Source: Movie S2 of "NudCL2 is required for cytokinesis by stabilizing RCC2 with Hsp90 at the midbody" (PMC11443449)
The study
The authors remove NudCL2, a co-chaperone of Hsp90, from cultured human cells by CRISPR/Cas9 and compare how knockout and wild-type cells divide, using live imaging, immunofluorescence and protein analysis.

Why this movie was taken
It belongs to a set (Movies S1-S6) that follows single wild-type and NudCL2 knockout HEK-293 cells (lines KO-1 and KO-2) through division. The file has no individual caption; from the file order it is most likely a KO-1 cell, but the exact line is not certain. One panel, transmitted-light differential interference contrast (DIC), 40x objective, with no fluorescent marker shown. Frames were taken every 5 min at 37°C; the printed clock is hours:min, with 00:00 the first frame in which separating sister chromatids are seen. The first frame carries no clock; the last reads 02:20. There are 30 frames. No scale bar is visible in the first or last frame.

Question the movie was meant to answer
How does a cell without NudCL2 go through division, and what is its state at the end of the recording?

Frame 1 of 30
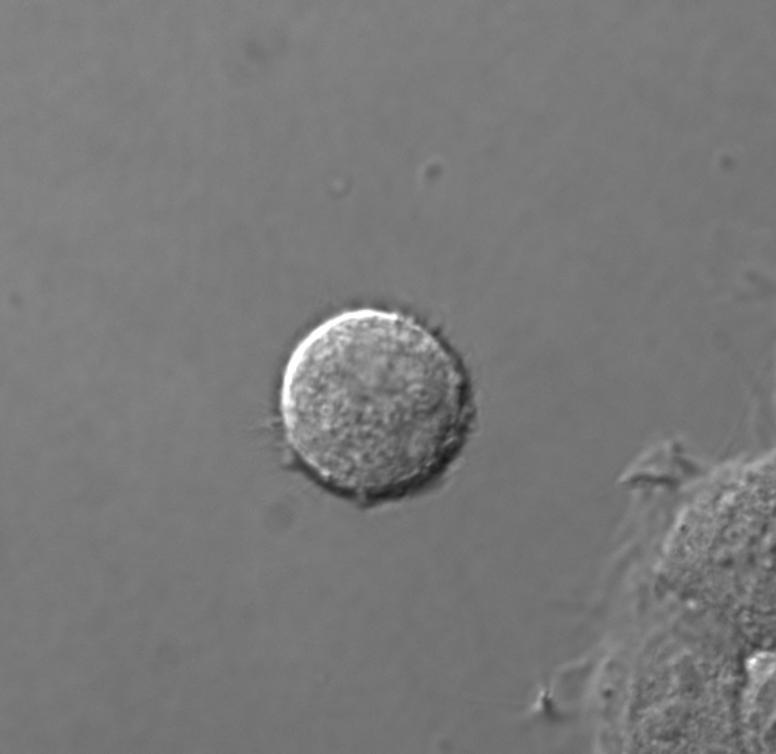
This HEK-293 cell has rounded up for mitosis and is probably in metaphase, its chromosomes held by the spindle just before the sisters part. Actomyosin tension in the cortex and osmotic swelling normally make a dividing cell a stiff sphere, giving the spindle room. This cell is nearly a perfect sphere, with fine projections at its rim that are probably retraction fibres still tethering it to the substrate, while its neighbours remain spread and flat. No nuclear outline or nucleolus is visible, which fits nuclear envelope breakdown. A smoother zone in the granular cytoplasm may be where the spindle and chromosomes exclude organelles, but without a DNA marker I cannot make out a metaphase plate. Counting back from the final clock time puts this frame about 5 min before visible chromatid separation.

Next, separase should cleave cohesin, the spindle should pull the sisters apart, and a RhoA-driven actomyosin ring should divide the cytoplasm, leaving a midbody bridge that ESCRT-III cuts. NudCL2 helps Hsp90 fold and stabilise client proteins; earlier work links it to the dynein regulator LIS1 and to cohesin. The experiment asks which of these steps, from segregation to final separation, falters without it.

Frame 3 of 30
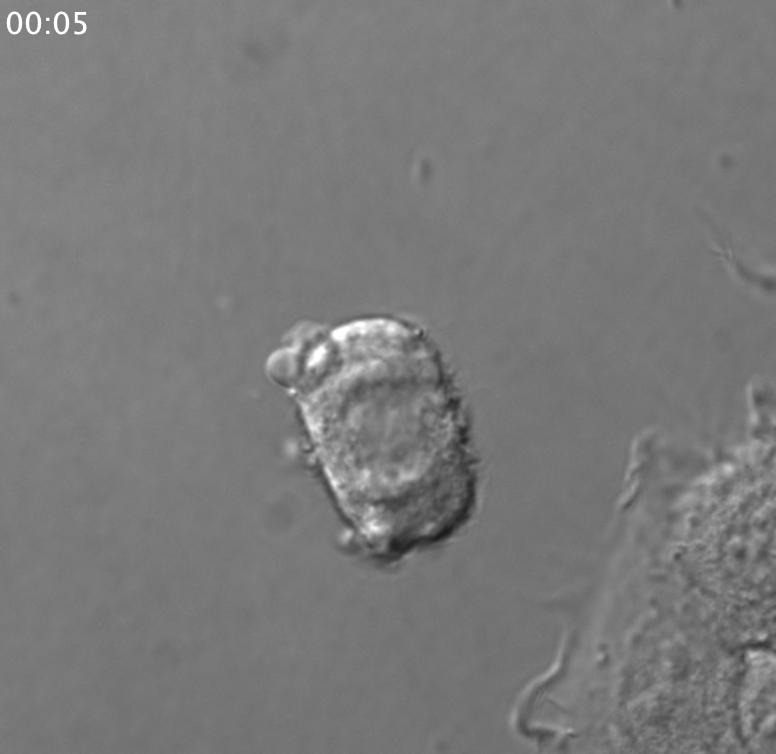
The cell has entered anaphase and, within about 5 min of visible sister separation, changed from a near-sphere to a barrel stretched along the spindle axis. This supports the earlier metaphase reading. Two curved transverse bands now lie toward opposite ends and probably mark the separated chromatid sets. Between them is a smoother, faintly streaked zone, likely midzone microtubules that exclude organelles. The lengthening fits anaphase B, when antiparallel microtubules slide apart and cortical dynein pulls on the asters, while the cortex stiffens at the equator and relaxes at the poles.

The flanks have flattened but no clear furrow has cut in. Blebs bulge from one pole, with smaller ones at the other, where membrane has probably come off a weakened cortex; in other cells such polar blebs vent pressure from equatorial contraction. So chromatid separation and elongation have begun in this probable knockout cell, though DIC could miss lagging chromosomes or fine bridges.

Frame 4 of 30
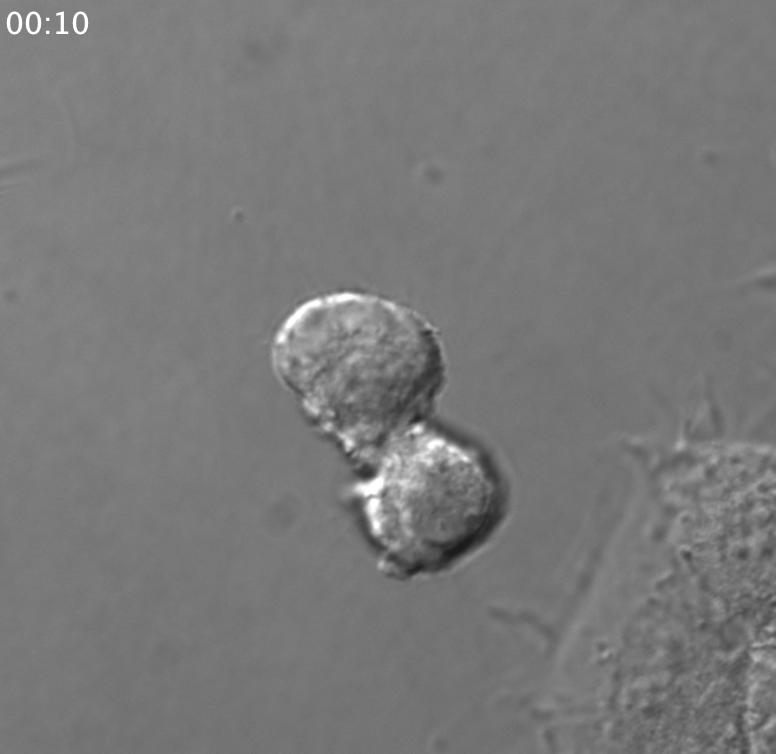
The cell has begun cytokinesis: within 5 min the equatorial cortex has cut in from both flanks, turning the barrel into two rounded daughters joined at a narrow neck. This speed fits a contractile ring in which RhoA, switched on by Ect2 at the midzone, drives formin-built actin and myosin II, so probable loss of NudCL2 has not blocked furrowing here. The neck is still too broad to call a midbody, and the lower daughter partly overlaps it, hiding its true width.

The large blebs at the upper pole have gone, leaving a smooth dome; actin and myosin probably rebuilt the cortex under them and pulled them back as that pole expanded. A small bleb persists at the other pole, and the membrane beside the furrow is rough, probably surplus surface folding as the ring closes. The upper daughter looks larger, but tilt could explain that. The chromatid bands are no longer distinct, so segregation errors cannot be judged.

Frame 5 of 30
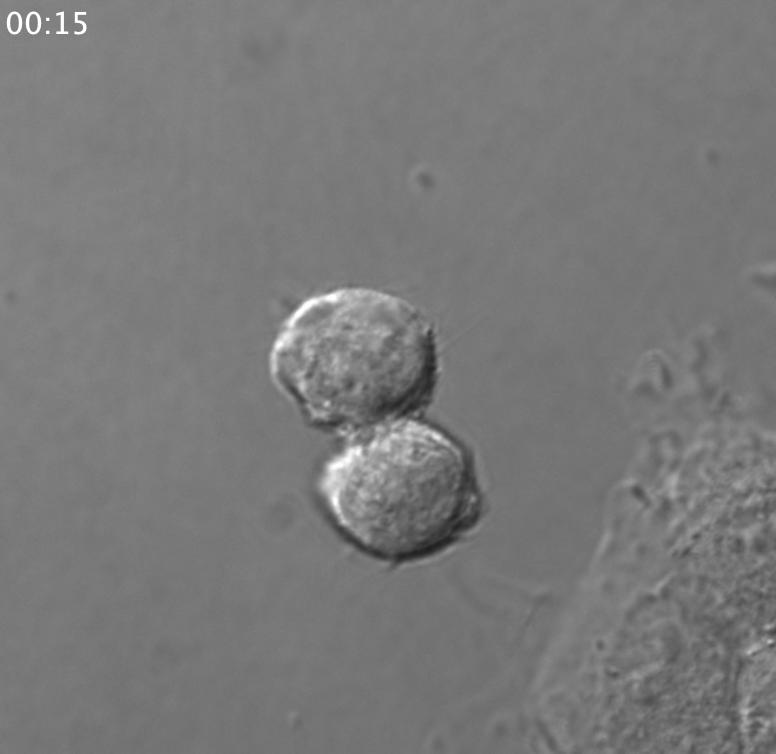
The contractile ring's progress has become hard to judge: the upper daughter has lost its taper toward the neck, and both daughters are now compact and rounded, but their junction looks no narrower than at 00:10. As a furrow closes, it normally squeezes cytoplasm out of the neck and packs the midzone microtubules into a bundle that becomes the midbody. Such a bundle may lie in that short, rough junction, but the daughters sit so close that I cannot resolve it, or tell how wide their connection still is.

The lower daughter has swung beneath its sister and their centres have drawn closer. Over the same minutes the daughters of the probable wild-type cell in this set move apart across a thin neck. Early loss of spindle elongation, a pair pivoting on a flexible connection, or tilt could each explain the difference. The lower daughter's former polar bleb is gone and a small bulge sits on its outer flank, so the cortex is still adjusting. The daughters now look closer in size, supporting tilt as part of the earlier difference. Neither has begun to spread, and no nuclei are distinct, so segregation remains unjudged.

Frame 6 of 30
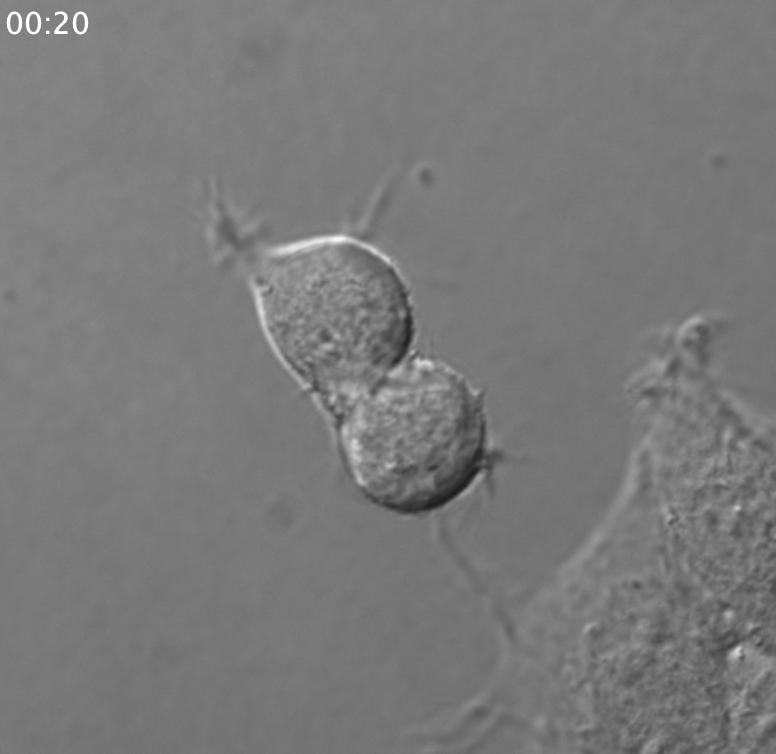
The daughters are leaving mitosis and beginning to grip the substrate again, mostly at the ends facing away from the division plane. The upper daughter has drawn its outer pole into a taper ending in a splayed tuft, with a second thin process beside it, and the lower one carries a small tuft on its outer flank. As Cdk1 activity falls, cells normally rebuild integrin adhesions and restart Rac- and Arp2/3-driven protrusion, first at the poles, where the furrow's RhoA activity is weakest; old retraction fibres may guide it here.

The whole pair has shifted toward the upper daughter's tuft, which suggests that it is pulling and that the sisters remain attached. Their junction now spans about half the width of the metaphase cell, with one flank running almost unbroken between them, whereas the probable wild-type cell shows a thin neck at this time. The ring may still be open or may have slackened, or overlap may hide a narrow bridge. A thin strand links the lower daughter to the spread neighbour; its origin is unclear.

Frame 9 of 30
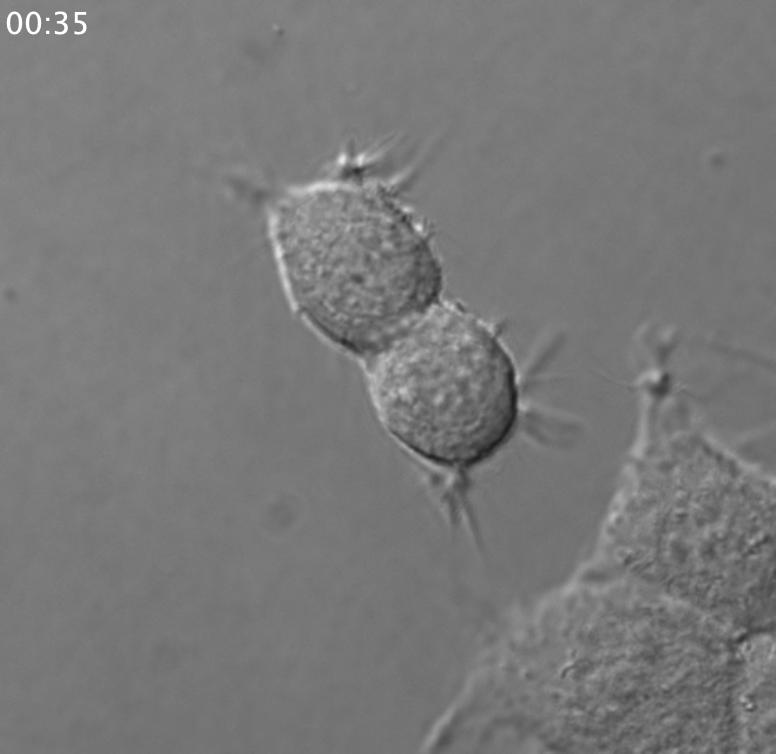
The daughters are building more protrusions but remain rounded and paired, so spreading has only begun. The upper daughter's far pole briefly raised a ruffled clump at 00:30, then bore splayed spikes. The lower one now has thin veils and spikes on its outer flank and a firm tuft at its far end. This turnover fits Rac- and Arp2/3-driven ruffles and filopodia testing the substrate, with few adhesions yet strong enough to flatten the cells.

Their junction was not stable: by 00:25 one flank ran straight across it, but the notch there returned by 00:30, and both flanks are now indented. The daughters may have pressed together and then rounded apart, or an open ring may have relaxed and tightened again. The waist is still about half as wide as the metaphase cell, whereas the probable wild-type cell has a thin neck by now, so the notch does not show that the ring ever closed. The sisters still move as a pair, but contact alone could explain this, and overlap hides any midbody. The strand to the neighbour has faded, so it probably detached or retracted.

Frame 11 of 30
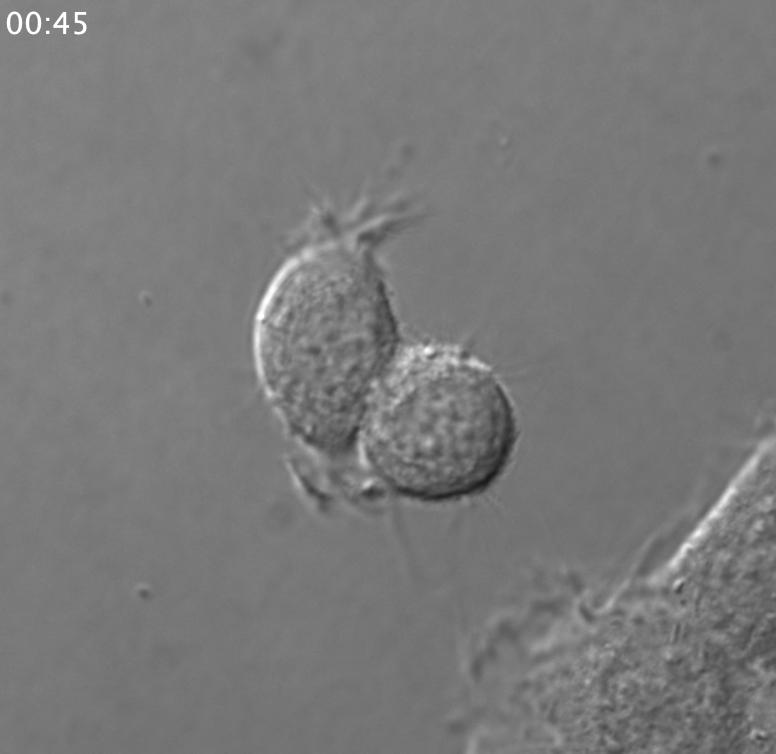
The daughters are testing and releasing footholds rather than spreading steadily. By 00:40 the upper one had stretched into a multi-cornered shape between three tufts, but by 00:45 it had given up the outward corner, rounded into an oval and turned, so the pair now bends in a V. Its weak adhesions probably failed under actomyosin tension, while Rac- and Arp2/3-driven growth continued elsewhere: one end keeps a splayed tuft, and a ruffled veil now spreads beside the junction, probably from the upper daughter. The lower daughter has lost most of its tufts and is nearly spherical again.

Folding has pressed the sisters together along a longer contact, from under half to about two thirds of the metaphase cell's width. A sharp boundary now marks it where the outer flank had curved smoothly across at 00:40. That line is what two rounded lobes overlapping would give, so it could cover a midbody, a thin bridge or a wider opening. A faint rounded zone inside the lower daughter may be a re-forming nucleus, but DIC leaves this uncertain. The sisters' turning together fits either a bridge or simple adhesion.

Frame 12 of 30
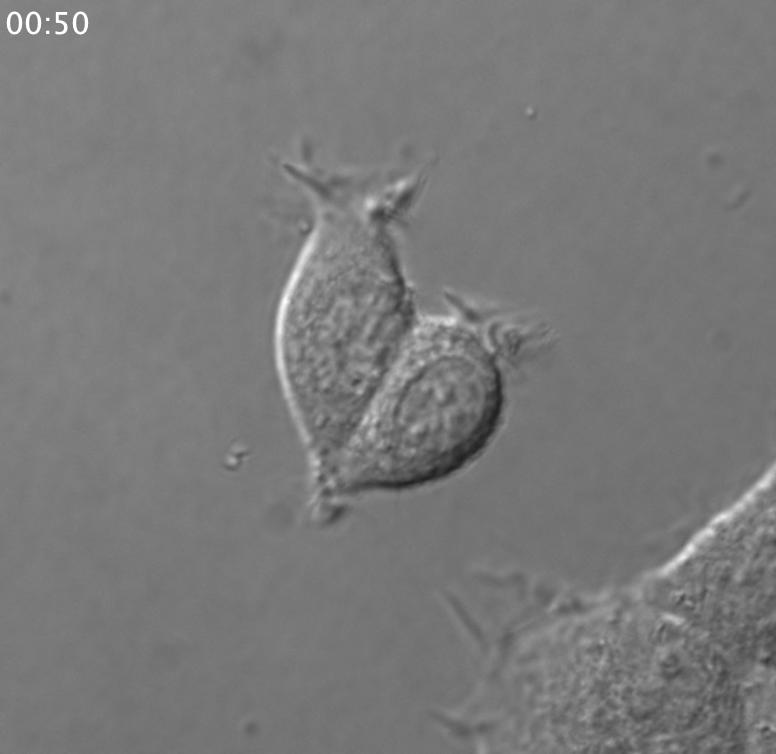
The lower daughter has rebuilt an interphase-type nucleus: a smooth oval outline now encloses coarse internal texture, with organelle-rich granular cytoplasm around it. This supports the faint rounded zone at 00:45 being its nucleus. After anaphase, membranes normally reseal around the chromatin and nuclear import swells it; flattening of the cell probably also made the outline easier to see. It looks like a single nucleus, though DIC could miss a small micronucleus, and the upper daughter's nucleus has no clear outline.

Both daughters now hold the substrate better. The upper one has stretched into a spindle shape, its far end drawn between two tufts with a concave edge, as cortical tension pulls against adhesions. The lower one has grown new spikes and ruffles on its outer shoulder. The veil beside the junction has condensed into a foot where both cells taper, so it may belong to both, not just the upper. Their boundary has lengthened and straightened, probably through cell–cell adhesion; any bridge remains unresolved.

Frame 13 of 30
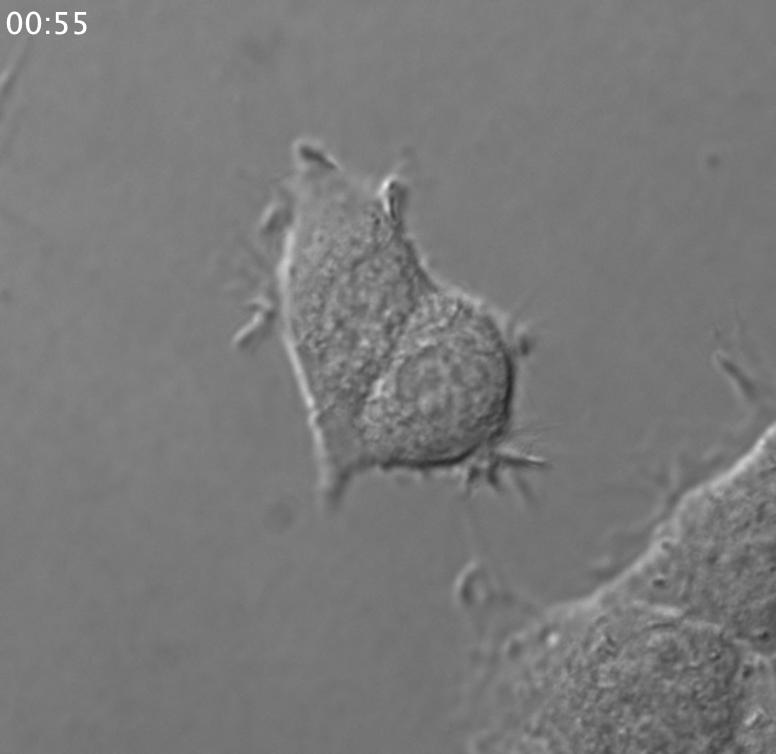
The upper daughter has spread further, while its sister lags. Its body has broadened and thinned into a flat sheet with a wide far end between two corners, and ruffles and fine spikes have appeared along its outer flank, which was bare at 00:50. New adhesions there probably let Rac- and Arp2/3-driven actin push outward instead of collapsing under cortical tension. The foot beside the junction has widened into a smooth, organelle-poor lamella continuous with this daughter, so it probably belongs mainly to the upper cell rather than to both.

The lower daughter stays thick and rounded around its nucleus, which is still outlined. Its shoulder spikes have shrunk and a new cluster has grown at its lower outer corner, so it is still changing footholds.

The notch between the sisters has filled into a continuous slope and their boundary is fainter toward that end. The spreading upper cell may simply hug or underlap its sister, or the furrow may be giving way beneath; a line seen in DIC cannot tell these apart.

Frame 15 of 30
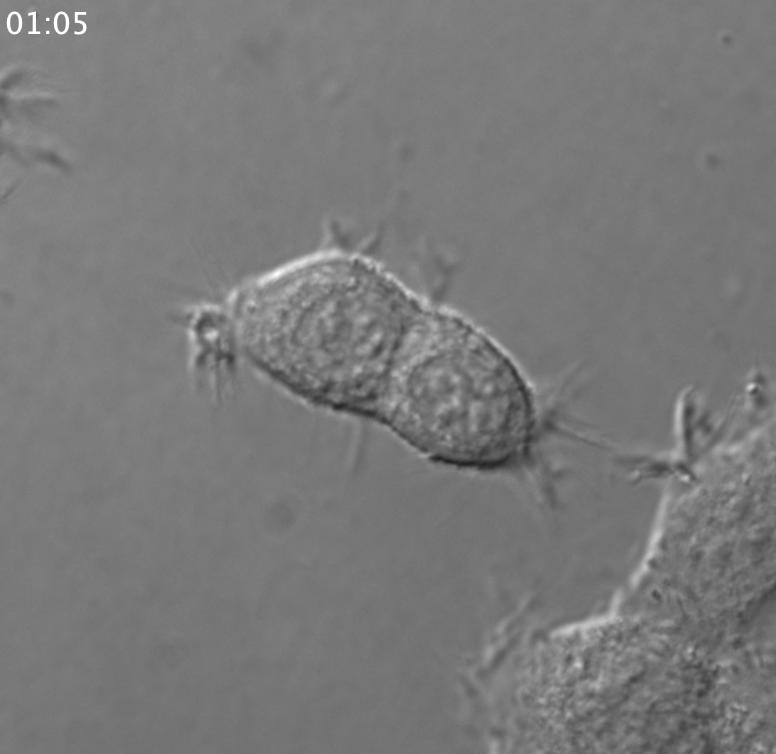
The upper daughter has abandoned its spread shape: by 01:00 its flat sheet and the foot beside the junction had withdrawn, leaving a compact oval. Actomyosin tension probably again exceeded what its young adhesions could hold. It now pulls mainly on a clumped tuft near its former outer-flank ruffles, and by 01:05 tapers toward it. The sisters have swung into a straight row with tufts at opposite ends, as expected if each pulls away from the other while they remain joined or adherent.

Both daughters now show one oval nucleus of similar size, the upper one's outlined for the first time. Coarse bodies inside are probably re-forming nucleoli and decondensing chromatin, though DIC could miss small micronuclei. The junction is notched on both flanks with a boundary across it, but it spans about two thirds of the metaphase cell's width, broader than at 00:40, so a partly reopened furrow remains as possible as two pressed sisters; any midbody remains hidden. The lower daughter has extended a filopodium toward the neighbour's tuft, but whether they touch is unclear.

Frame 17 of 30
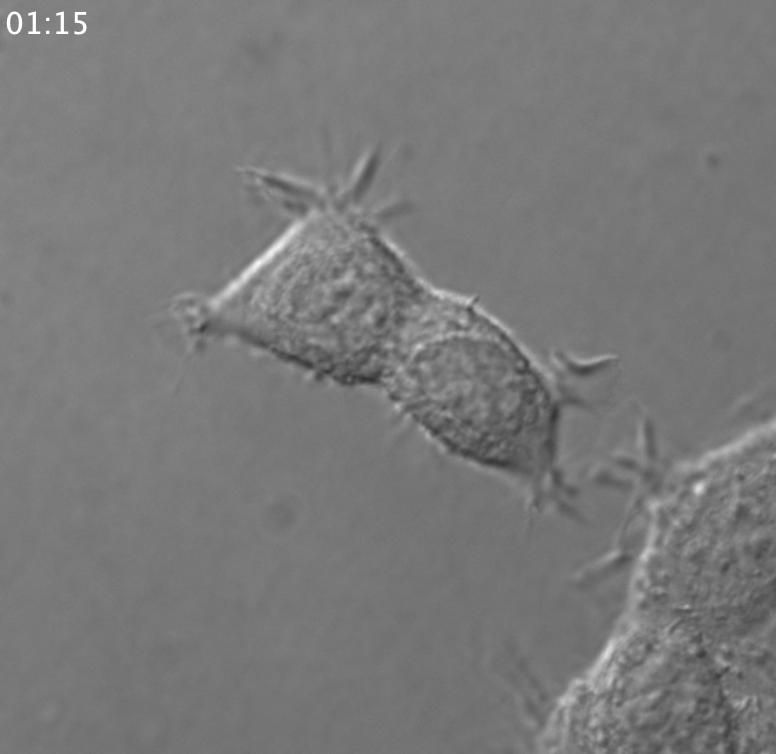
Both daughters are now pulling from paired footholds, and this time the grip has held for at least 5 min. By 01:10 the upper daughter had drawn its far end taut between its clumped tuft and the small outer-flank spikes, which have since grown into long, stiff-looking splayed bundles, probably of actin. The straight edge between these corners fits cortical actomyosin tension strung between adhesions. The lower daughter has likewise gone from a rounded end to two anchored corners. Its filopodium toward the neighbour was gone by 01:10, so any contact was brief.

As the cells flatten, the lower nucleus looks larger and more sharply outlined, consistent with import-driven swelling, though flattening alone could widen it.

The sisters' boundary, distinct at 01:05, has blurred into granular cytoplasm between the nuclei. The waist remains notched on both flanks and is slightly narrower than at 01:05, but still broader than when the furrow first cut in. Pulling is therefore not drawing it out into a thin bridge; overlapping cells could hide the boundary, or the sisters may share an open cytoplasmic connection.

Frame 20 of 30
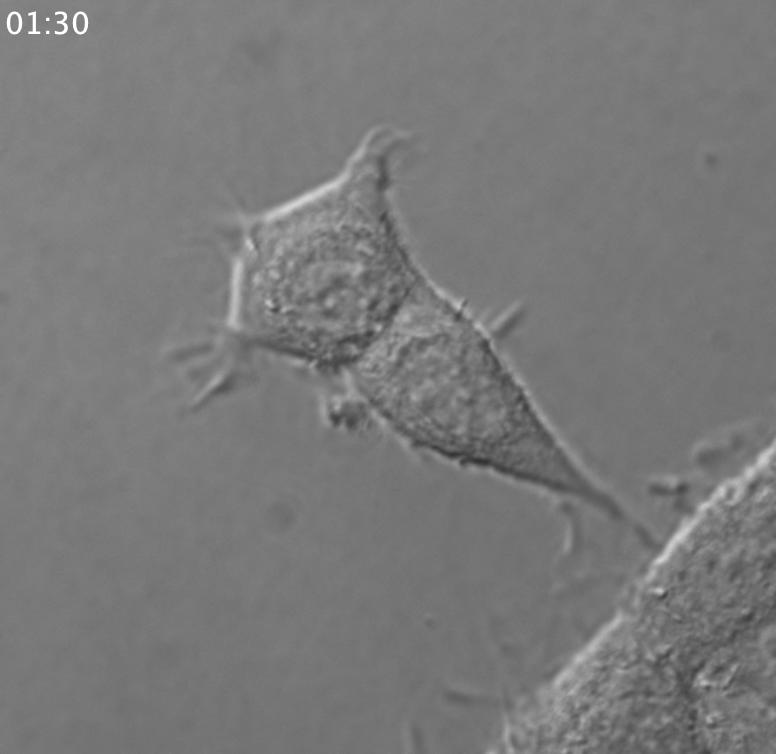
The lower daughter has turned from brief probing to a sustained pull toward the neighbour. By 01:20 a thin, wavy process spanned the gap from its outer corner. Over the next 10 min that corner grew into a long taper with a straight strand running to the neighbour's edge, and the second corner was lost. Wavy becoming taut suggests an adhesion now bearing actomyosin tension, though DIC cannot show whether it grips the neighbour itself, perhaps through cadherins, or the substrate beside it.

The upper daughter's stiff spikes gave way to ruffles at 01:20, and its outer edge then pushed forward between its corners. By 01:30 it was a polygon with concave edges strung between three footholds, so this spreading has lasted longer than earlier attempts.

A sharp boundary again separates the sisters. Because that line comes and goes as the lobes flatten and tilt, it cannot settle whether they share cytoplasm; the waist still spans about two thirds of the metaphase cell's width. The ruffled clump beside the junction began as spikes on the lower daughter, so it is probably protrusion, not a midbody.

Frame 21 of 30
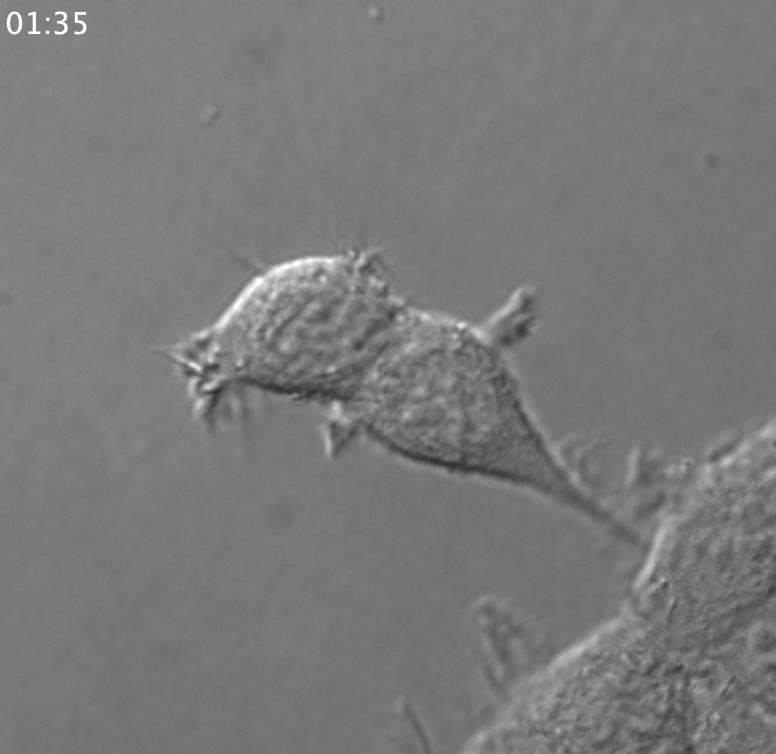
The upper daughter has lost its grip at two of its three footholds and recoiled, so even its longest spreading attempt has not become stable. Its concave, tension-bearing edges have given way to a smooth dome. Fine straight hairs radiate from the rounded edge and are probably retraction fibres left as actomyosin tension outran the adhesions. The upper corner has collapsed into a ruffled patch, while the foothold on the outer flank persists as a denser clump of spikes.

The lower daughter has kept its long process to the neighbour, and that process now looks thicker. The neighbour's edge has risen to a blunt corner where it ends, which suggests mechanical coupling, although the neighbour's own protrusion could also explain it. The lower daughter's flank spike has thickened into a ruffled foot.

The flank that ran straight across the sisters is notched again as the upper one rounds. Their boundary is less distinct, as at 01:15, so a bridge remains unresolved; each still appears to have one nucleus.

